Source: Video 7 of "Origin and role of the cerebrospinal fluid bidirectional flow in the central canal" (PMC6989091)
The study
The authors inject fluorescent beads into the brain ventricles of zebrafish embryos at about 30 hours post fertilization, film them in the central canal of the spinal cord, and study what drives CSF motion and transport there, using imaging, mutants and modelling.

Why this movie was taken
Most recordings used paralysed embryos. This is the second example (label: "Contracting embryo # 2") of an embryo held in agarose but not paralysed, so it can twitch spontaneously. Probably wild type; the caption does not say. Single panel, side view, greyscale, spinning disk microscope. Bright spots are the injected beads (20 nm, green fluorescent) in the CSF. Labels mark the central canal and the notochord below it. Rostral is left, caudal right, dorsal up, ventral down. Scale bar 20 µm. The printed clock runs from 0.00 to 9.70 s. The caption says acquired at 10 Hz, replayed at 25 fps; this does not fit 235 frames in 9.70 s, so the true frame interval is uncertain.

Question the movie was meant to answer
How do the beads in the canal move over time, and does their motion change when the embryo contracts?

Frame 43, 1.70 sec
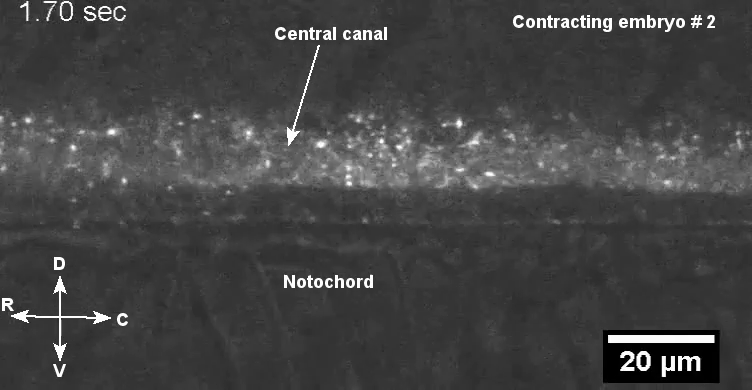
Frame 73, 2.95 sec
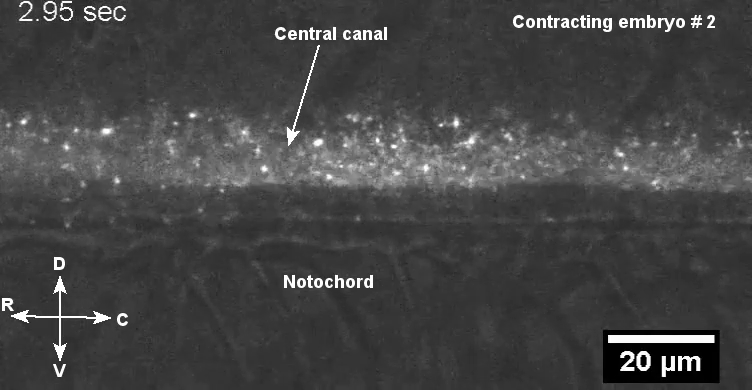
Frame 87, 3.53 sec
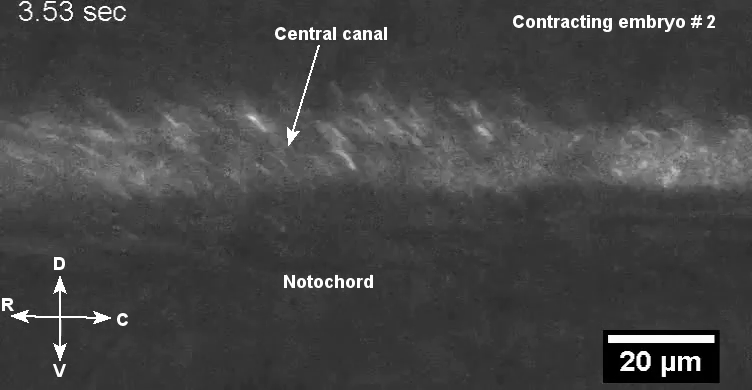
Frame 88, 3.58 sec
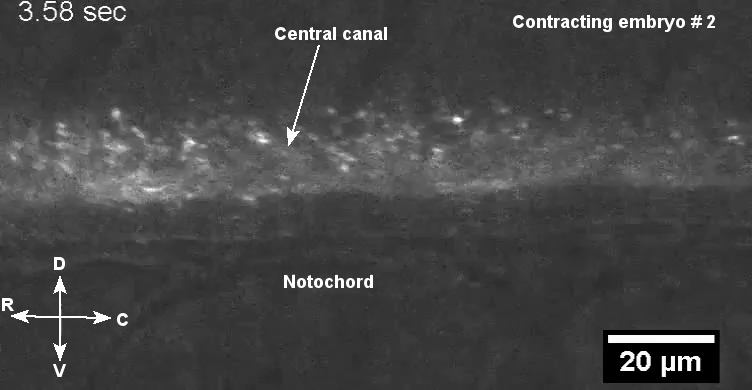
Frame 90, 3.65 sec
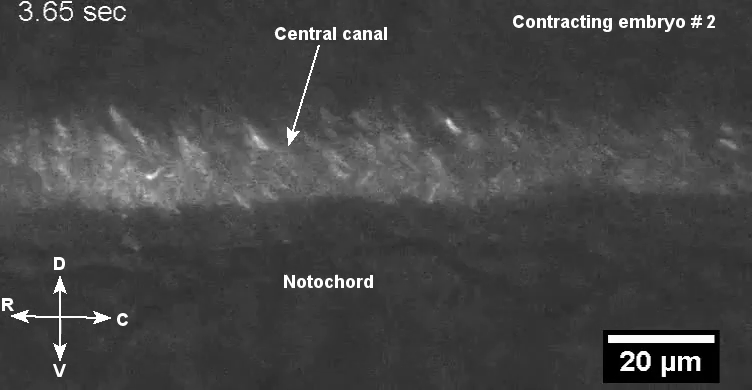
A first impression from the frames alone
Surge direction differs between twitches: rostral after the first, caudal after the next three. Seen: after about 1.7 s one cluster goes about 11 µm rostrally, while after the second, third and fourth events mid-field clusters go 7-15 µm caudally. The settling tissue creeps rostrally after all four, so recoil does not set the sign. The first event also differs in tissue motion: its earliest streaks are nearly axial, with haze strongest caudally, whereas the second and third start oblique, with haze strongest rostrally. Inference: the trunk level or side that contracts, or refilling from the rostral versus the caudal end, may select the direction. Sign-changing surges would spread solutes both ways, while a caudal bias would pump them. Four events cannot show a rule.

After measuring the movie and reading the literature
Twitch-driven spinal fluid surges go either way
In one twitching zebrafish embryo, fluid in the middle of the filmed canal drifts headward after the first twitch and tailward after the next three; the source paper already plots both directions over 204 twitches and says direction did not follow its estimates of twitch direction or strength.

The embryo twitches four times. After each twitch, beads in the ventral half of the canal drift briefly before the normal slow flow returns. I removed tissue motion using beads stuck to the walls and measured the moving beads. In the middle of the field the drift is rostral after the first twitch (-1.96 px/frame) and caudal after the next three (+2.44, +4.30, +2.58). All four lie outside the range of 36 quiet windows in the same movie, -0.52 to +1.73, and injected motion of either sign was recovered. Kymographs and frame-pair correlation agree. The tissue creeps rostrally after all four, so recoil does not set the sign, and the same beads return to focus, so a change of plane is unlikely.

There are limits. Baseline flow is already caudal here, and tracking, which loses fast beads, shows the first reversal but no excess after the second and third twitches. In the caudal third only the rostral drift after the first twitch is firm. The rostral third does not reverse, and the strong mid-field reversal lasts only a few frames. The dorsal half is unreadable.

The contrast drawn between twitches needs correcting. Twitches 2 and 4 begin like twitch 1, with near-axial streaks and a bright caudal end, then pass to a rostral-bright phase that twitch 1 lacks; twitch 3 shows only that phase. The last phase matches the drift in four of four events. I noticed this afterwards and it rests on one rostral case. In Video 6 brightness takes both signs while flow is rostral in all 13 windows; most of those do not exceed its rostral baseline, so that movie is only weak evidence against. Video 1, without twitches, shows no surge.

The source paper already contains the finding. It describes a fast displacement in either direction and a slower counter-flow, citing this video, and reports no correlation with estimates of contraction direction or strength. Fig. 5E plots both signs for 204 contractions in 22 embryos. Fig. 5B,C appear to show this recording, and Fig. 6 shows faster spread in contracting embryos. By their account the drift seen here is the return flow; I could not measure the fast phase to check.

What selects the sign, and whether there is a caudal pumping bias, cannot be settled by four events in one embryo. I score it low: a true example of a published result, with one weak unpublished lead.

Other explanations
1. Side or last phase of the bend selects the sign. For: last haze phase matches surge sign in 4 of 4 events. Against: noticed afterwards, only one rostral case; in Video 6 haze takes both signs (-11.7 to about +9) while flow is rostral in all 13 windows, though Video 6 surges barely exceed baseline so this is weak evidence; the paper found no correlation with estimates of contraction direction or strength in 204 events. About 12%.
2. Different focal plane of the steady two-way flow. For: dorsal flow is normally rostral (Fig. 1) and the rostral third does not reverse. Against: the same stuck beads return in focus with 0.1-0.4 px vertical offset after event 1; reversal appears in three adjacent bands and decays. About 7% as full cause; may contribute.
3. Tissue recoil or stabilisation error. Against: recoil is rostral after 4 of 4 events while drift has both signs; stuck beads read about 0. Under 3%.
4. The caudal 'surges' are only the caudal cilia-driven baseline. For: tracking means for events 2-3 equal the pre-event level. Against: kymograph slopes exceed the highest of 36 quiet windows in 3 of 3. About 5%.
5. Clock, dropped frames, splicing: affect speed, cannot reverse sign. Under 1%.
6. Caudal pumping bias: 3 of 4 in one embryo, no test. Fig. 5E by eye has more caudal than rostral points.

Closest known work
PMC6989091 (source, opened): nearest and the same finding, apparently with this recording plotted, plus 204-event statistics. Left as new: only the order of brightness phases within each twitch and its 4 of 4 match. PMC6143598 (opened by keyword): bidirectional canal flow in paralysed embryos and neuron responses to contractions; passages returned do not treat surge direction. PMC10617989 (opened by keyword): Reissner fibre in larvae; contractions only hinder imaging. PMC4915066 (seen in search, not opened): CSF movement between ventricles. Olstad et al. 2018, cited in the source for contraction-driven ventricular flow, was not found by search and not read.

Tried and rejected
Fast displacement across a twitch by matching bead patterns before and after: correlations 0.10-0.27 with scattered lags, against 0.49-0.55 for a 3-frame quiet control. A +18.9 px/frame peak in event 3 rejected (correlation 0.17). Lag-2 centroids too noisy, including contrary signs in single bands (e.g. -1.59 caudal third f172-180, +0.41 mid-field f50-58). The rostral ventral alignment window locked to the printed compass and Video 6 shifts near zero in blurred frames were ignored. Streak orientation too incoherent to rank events.

